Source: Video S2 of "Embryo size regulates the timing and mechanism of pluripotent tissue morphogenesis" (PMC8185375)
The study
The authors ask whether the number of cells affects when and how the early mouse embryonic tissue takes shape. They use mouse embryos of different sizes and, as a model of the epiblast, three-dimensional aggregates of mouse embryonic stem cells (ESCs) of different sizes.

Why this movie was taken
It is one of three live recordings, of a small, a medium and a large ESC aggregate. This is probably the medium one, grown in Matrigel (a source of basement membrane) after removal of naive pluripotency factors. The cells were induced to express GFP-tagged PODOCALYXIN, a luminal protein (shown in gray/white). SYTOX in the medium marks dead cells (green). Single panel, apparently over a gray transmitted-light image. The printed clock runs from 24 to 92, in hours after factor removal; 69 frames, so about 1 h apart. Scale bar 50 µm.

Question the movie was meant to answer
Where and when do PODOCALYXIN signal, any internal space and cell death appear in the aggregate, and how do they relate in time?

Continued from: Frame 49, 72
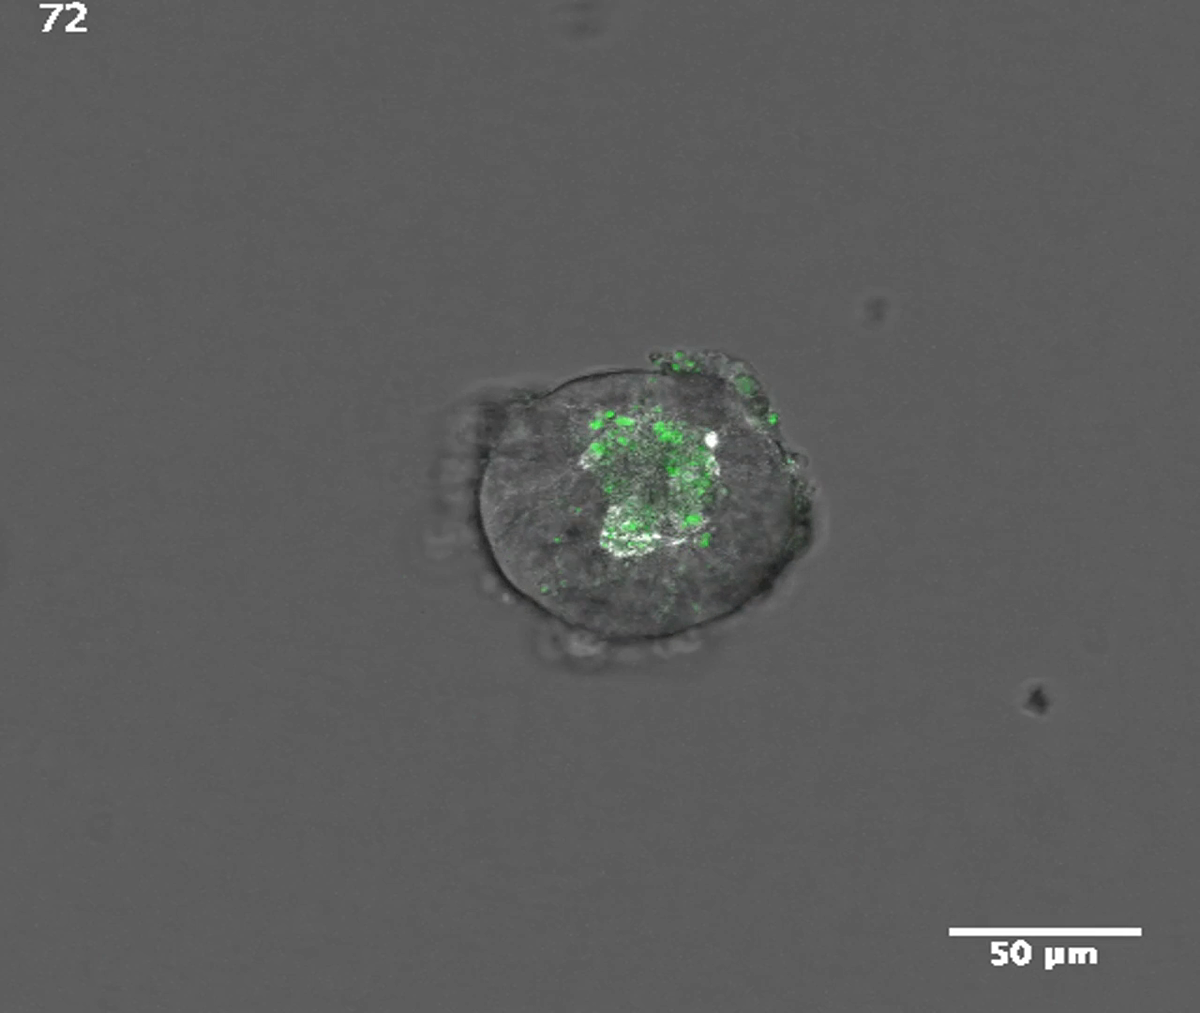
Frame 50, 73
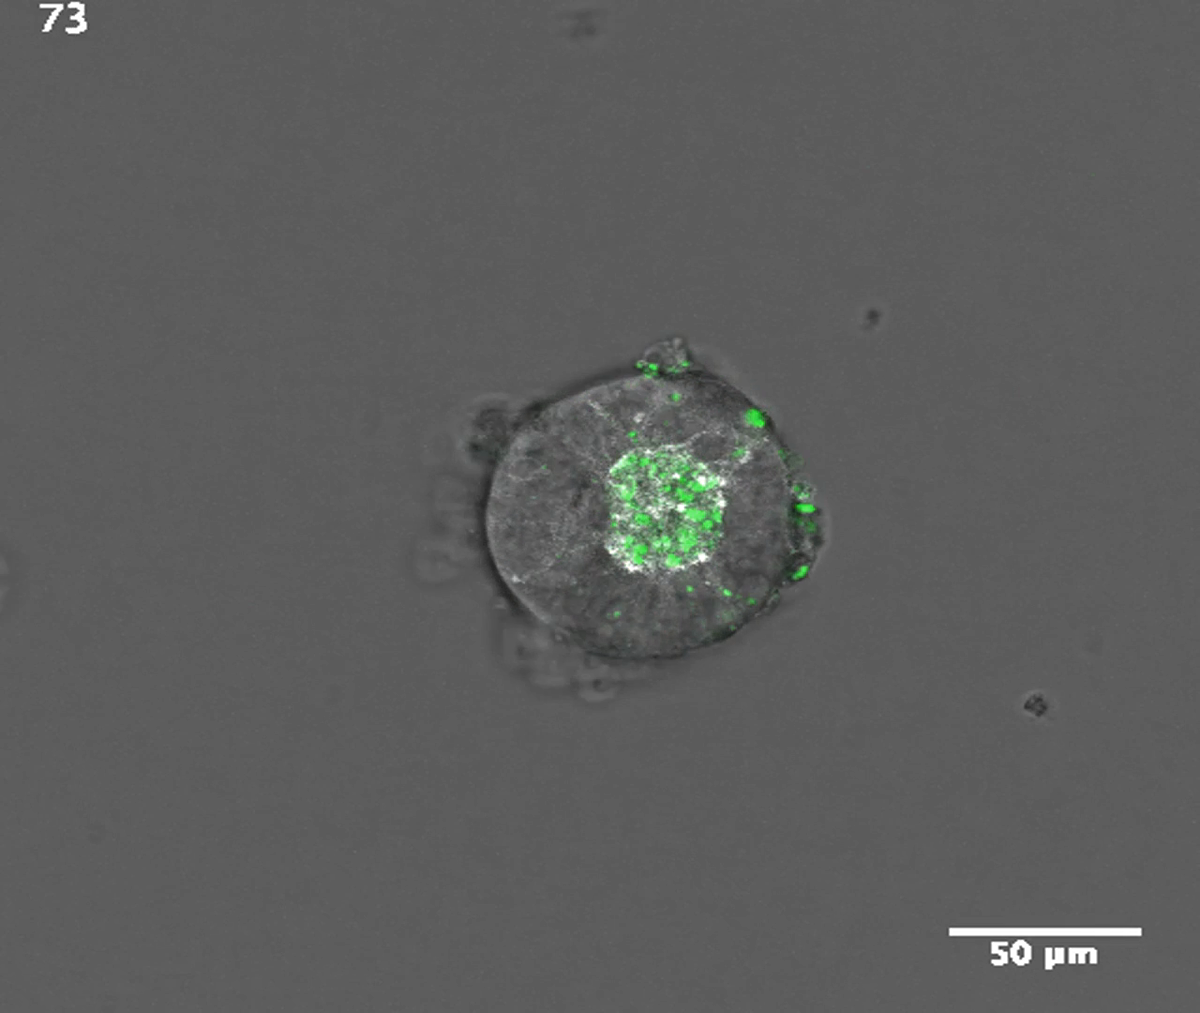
The outer epithelium now appears in cross-section as a wall around one compact, PODOCALYXIN-lined compartment. The lining runs around most of a rounded-square domain about 31 by 33 µm, and faint radial borders cross the wall below it, as expected if cells point their apical ends inward. So complete a change within an hour, with surface cells and distant debris also changing focus, suggests that the aggregate turned or the optical plane shifted, rather than the lumen being rebuilt. The left-wall bulge, duller core and persistent upper-right focus from 72 h may therefore have been partly oblique views.

SYTOX fragments fill the compartment, mixed with PODOCALYXIN, which probably marks shed membrane or remains of dying cells. A rounded, PODOCALYXIN-outlined cell lies in the wall at the compartment's upper right; it may be dividing or leaving the epithelium. A few SYTOX specks remain in the wall and at the outer surface. This is a shared lumen packed with debris, still not a clear cavity.

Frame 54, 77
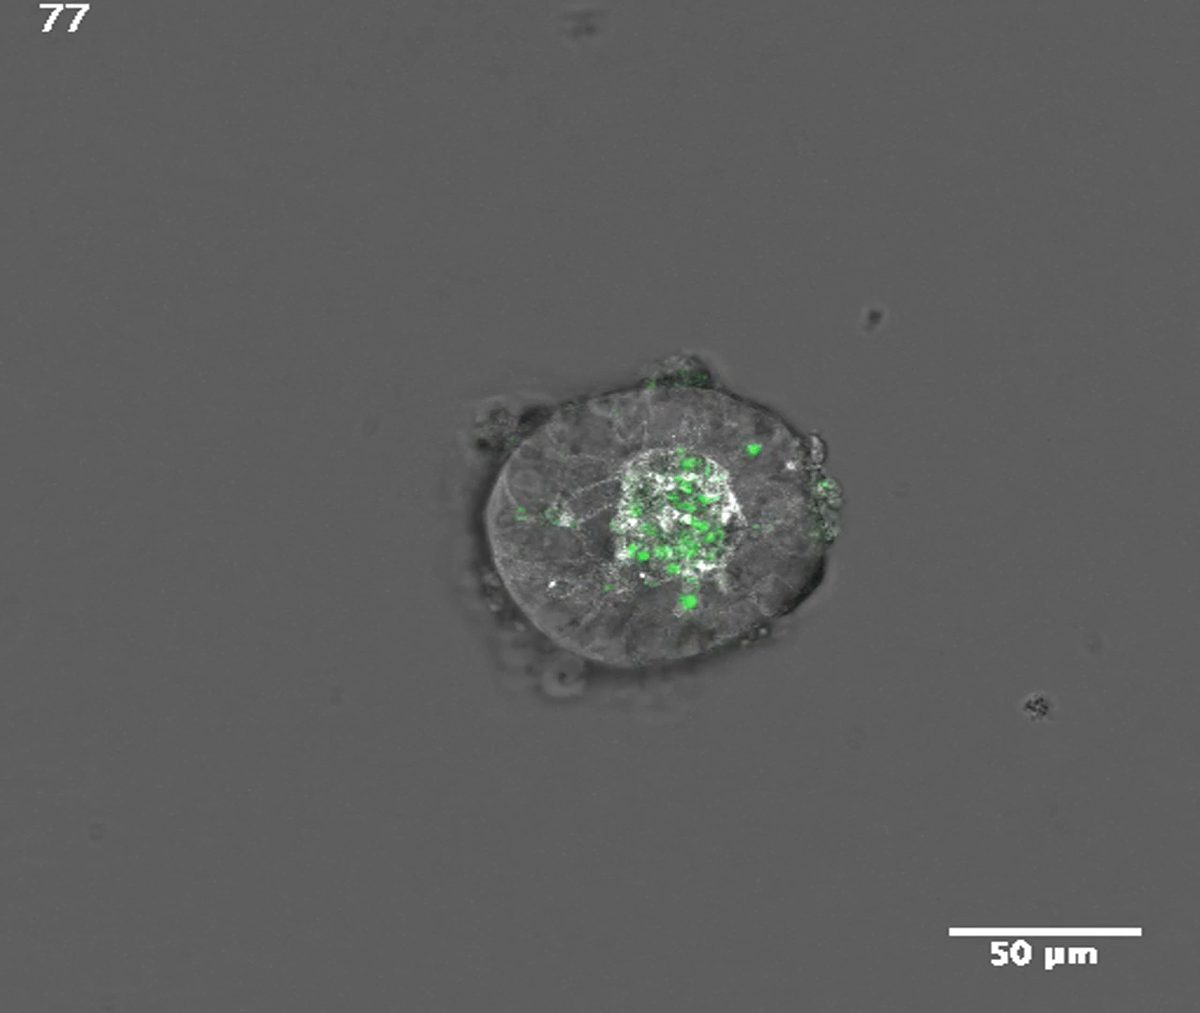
The outer epithelium is holding its apical compartment steady while cells within the wall continue to die. The PODOCALYXIN-lined space stays near 33 by 33 µm, and the aggregate grows little if at all (about 88 by 74 µm), so fluid pumping is not yet visibly inflating the lumen. The compartment's persistence supports reading the 73 h view as a stable lumen seen in section. Its lower border becomes more ragged by 77 h, and PODOCALYXIN still mixes with SYTOX fragments inside.

SYTOX-positive bodies recur in the wall. One lies above the compartment at 75 h, a similar one sits close to its border at 76 h, and none remains there at 77 h; this may be a dying cell shed apically, although hourly sampling cannot prove identity. In the left wall, PODOCALYXIN strands present from 74 h connect the lumen by 77 h to a small SYTOX-associated focus about 13 µm away, possibly a narrow side cleft or the outline of a dying cell. No clear, debris-free cavity is resolved.

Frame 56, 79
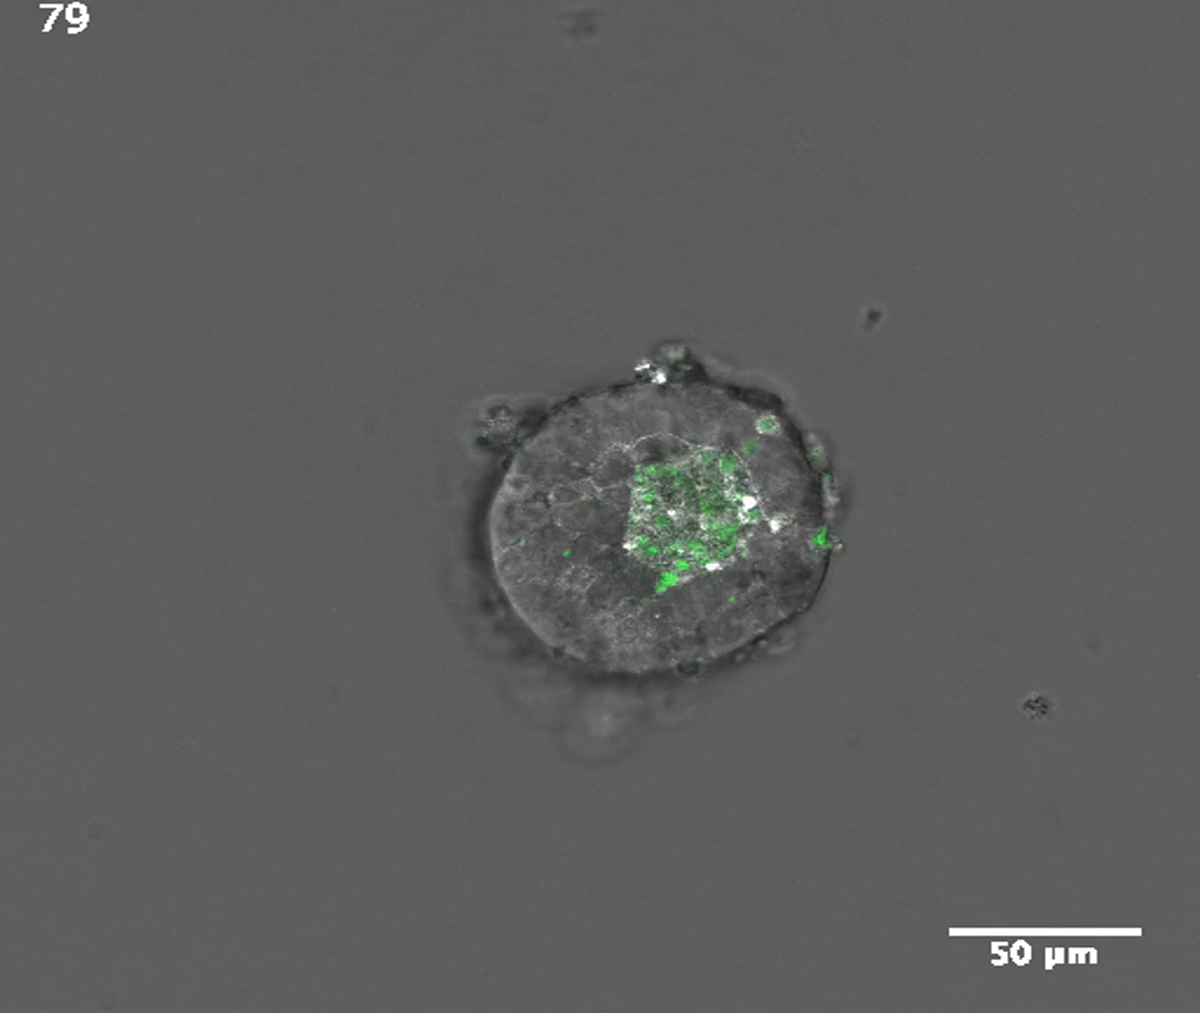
The outer epithelium keeps its shared apical compartment, but the PODOCALYXIN lining is starting to separate from the debris inside. By 78 h a thin PODOCALYXIN line arcs above the debris, and by 79 h it forms a scalloped boundary with a darker strip, about 5–7 µm deep, beneath its left part. This may be the first sign of fluid lifting the apical membrane away, although cells bulging between line and debris could look the same. The compartment is still about 34 µm across and the aggregate barely grows (about 89 by 76 µm).

In the left wall, the PODOCALYXIN strands now outline rounded cells, and the SYTOX focus at their end is gone by 79 h. This favours a branching side cleft over the outline of one dying cell. The SYTOX-positive body below the compartment at 77 h reaches its border by 78 h and forms its debris-filled tip at 79 h, consistent with apical shedding. A rounded, PODOCALYXIN-outlined SYTOX-positive body near the upper-right rim shows that death in the wall continues.

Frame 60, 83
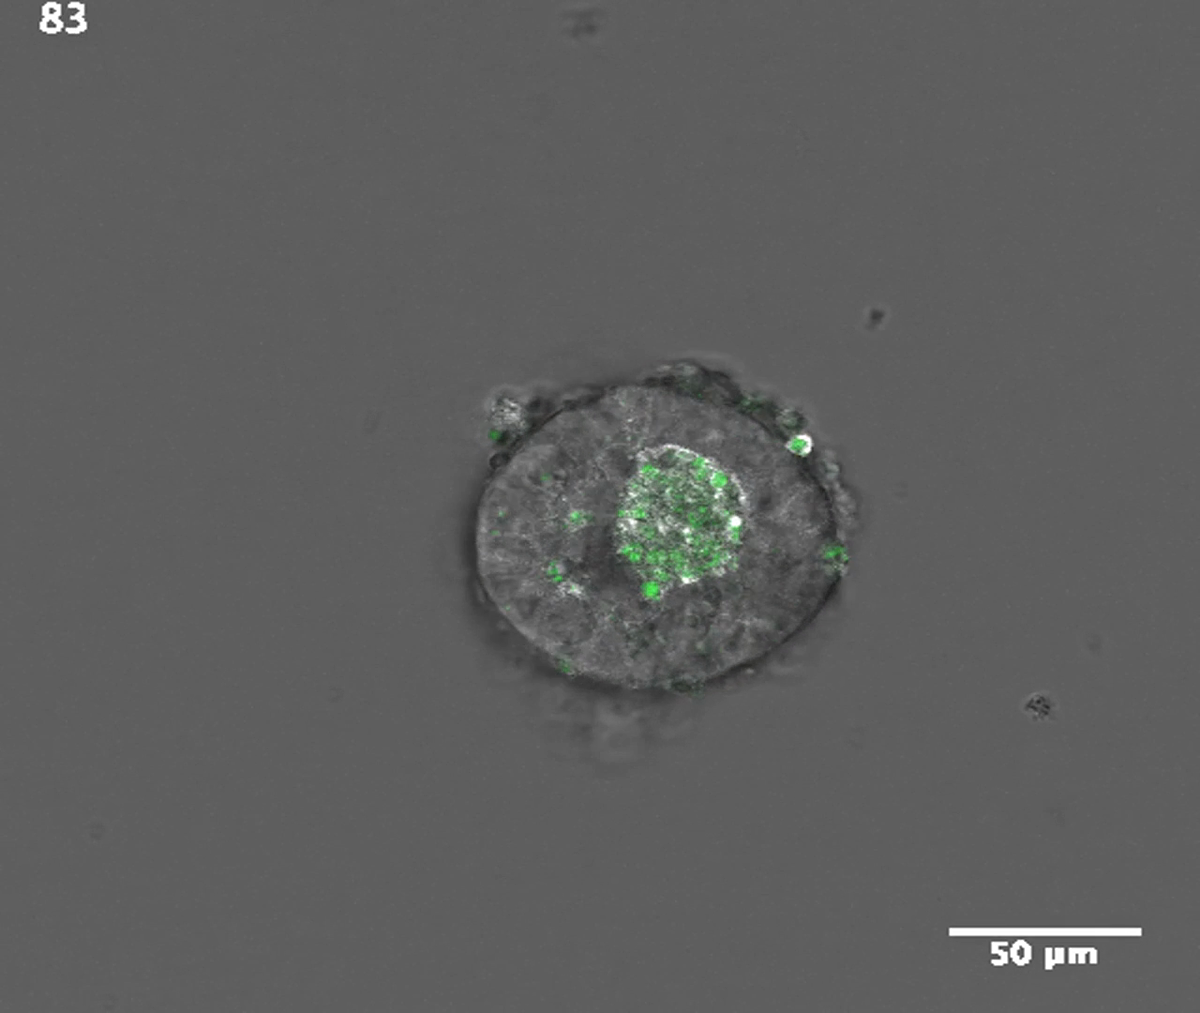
The outer epithelium is keeping its apical compartment and smoothing its boundary, while dying cells appear in and around the wall. By 82–83 h PODOCALYXIN forms a clean arc over a more rounded, debris-packed compartment, about 33 by 37 µm. The darker strip seen at 79 h is gone by 80 h, leaving only a narrow gap under the arc, so I no longer read it as a sign of fluid lifting the membrane. The aggregate reaches about 95 by 78 µm, so the wall grows more than the lumen.

In the left wall, the PODOCALYXIN strands outline a rounded cell until 81 h, then give way to SYTOX-associated fragments at 82–83 h. This weakens the side-cleft reading and suggests death there. In the right wall, a PODOCALYXIN-rich body about 6–8 µm across lies just outside the lumen at 80 h. By 81 h the signal is a short spur continuous with the lining, and thin PODOCALYXIN lines run from it to the rim, toward a SYTOX-positive surface body. The lines fade at 82 h and the spur is gone by 83 h. One or two cells may briefly have spanned the wall, or a lumen corner may have extended into it; focal shift could contribute. The SYTOX-positive body near the upper-right rim at 79 h may have left basally, since similar bodies lie progressively outward until 83 h.

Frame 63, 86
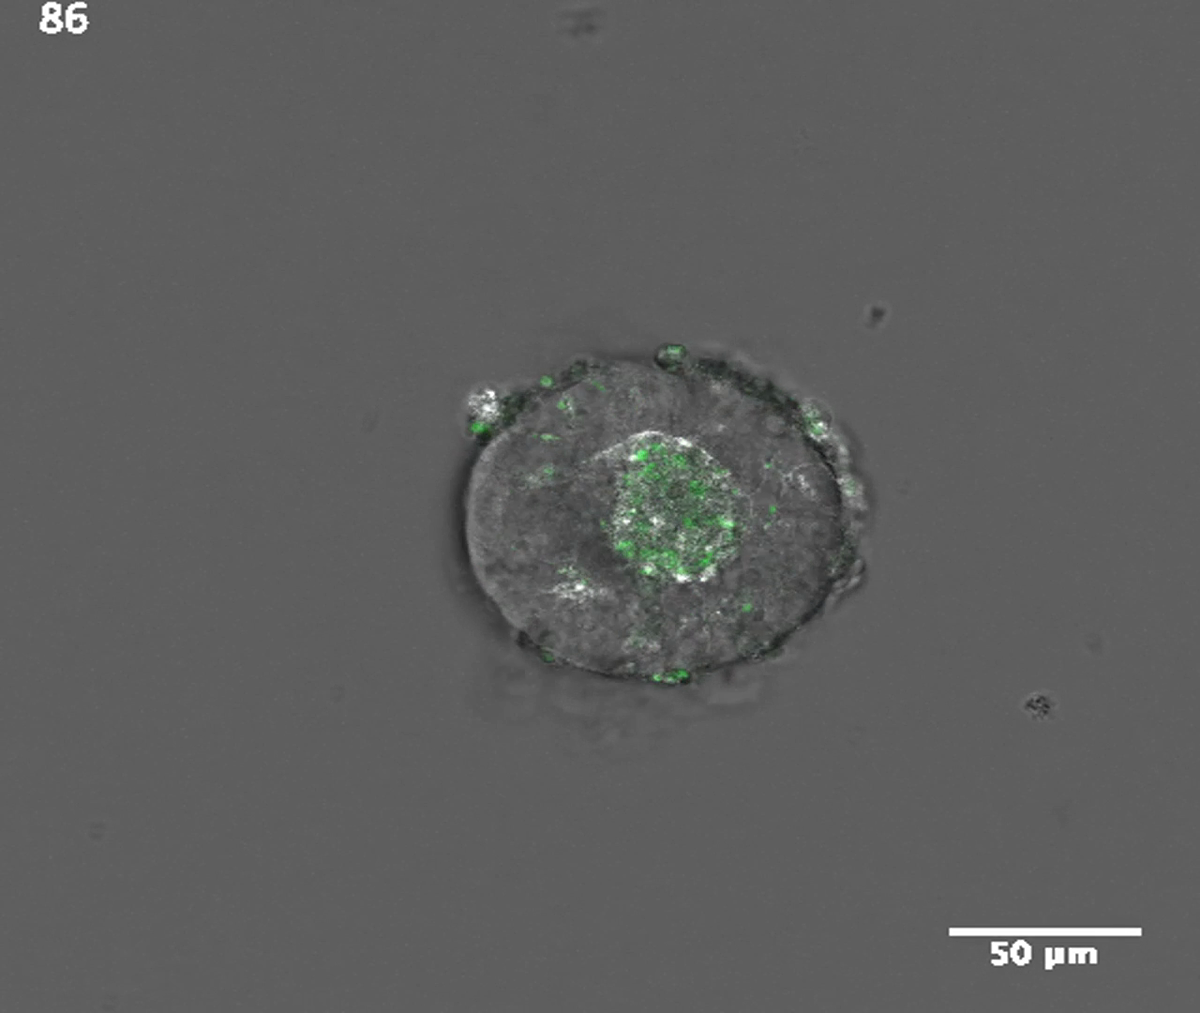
The outer epithelium keeps growing around a compartment that does not expand, while PODOCALYXIN remodels along part of the lining and death increases within the wall. The aggregate reaches about 99 by 82 µm, but the debris-packed domain stays near 33 by 39 µm, so proliferation probably adds to the wall faster than fluid opens the lumen.

At 84–85 h the PODOCALYXIN arc spreads beyond the debris toward the upper left, leaving a smooth gap of about 5–8 µm, which narrows by 86 h. This could be a brief fluid pocket or a cell bulging behind the lining, as at 79 h.

In the right wall, a PODOCALYXIN strand lies beside the lumen at 84 h; similar signal lies farther out at 85 h and, fainter, about halfway to the rim at 86 h. It may mark a cell moving basally, though focal shift is possible. The lower-left PODOCALYXIN patch persists with little SYTOX by 86 h, so death alone, as I suggested at 83 h, explains it less well than a secondary apical site. SYTOX-positive area within the wall section reaches about 210–230 µm², roughly twice its level at 80–82 h, while that inside the compartment hardly changes. No clear cavity is resolved.

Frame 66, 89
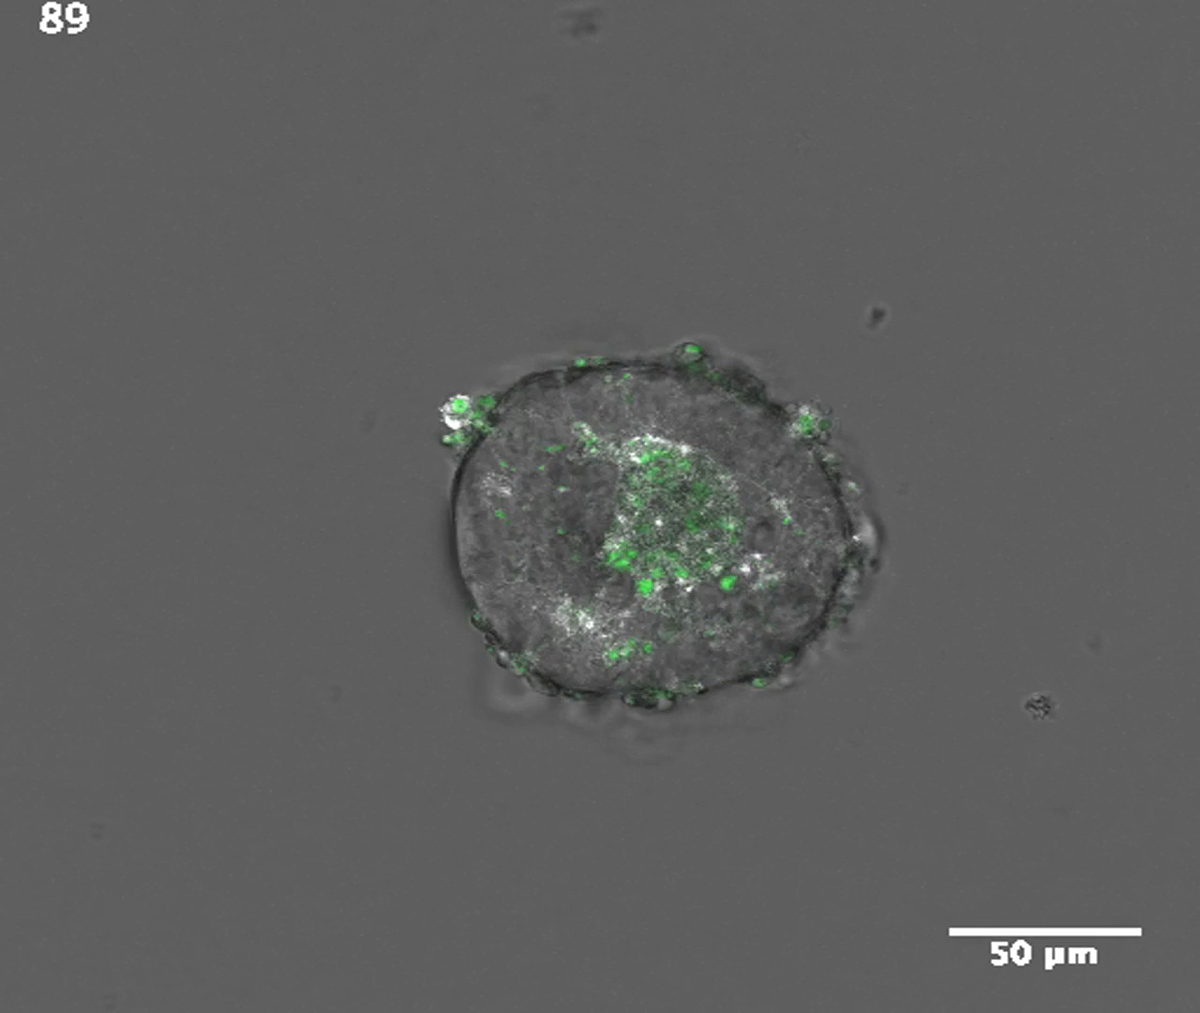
The outer epithelium keeps expanding around a debris-packed compartment whose outline is becoming angular, and an apical branch may be opening into the wall. The aggregate reaches about 105 by 88 µm, while the main compartment stays near 33 µm wide, so the wall still outgrows the lumen.

PODOCALYXIN strands extend from the compartment's upper-left corner at 87 h, become a granular wedge at 88 h, and form a tongue about 15 µm long containing SYTOX fragments at 89 h. With the smooth gap gone, a debris-filled side cleft fits better than the fluid pocket I proposed at 86 h, although a dying cell leaving the wall remains possible.

In the right wall, a PODOCALYXIN strand about 17 µm long runs alongside the lumen at 87 h, some 7 µm outside it, and the signal is a patch against the lumen's lower-right corner at 88 h. This weakens the idea of one cell moving basally; a folded or separate apical surface fits as well.

The lower-left PODOCALYXIN patch nearly vanishes at 88 h and returns broader at 89 h, with SYTOX fragments nearby; either an unstable apical site or focal shift could explain this. SYTOX in the wall section rises further, to about 280–350 µm². On the upper-left surface, a PODOCALYXIN-rich cell shows SYTOX inside by 89 h, probably as its membrane fails. No clear, debris-free cavity is resolved.

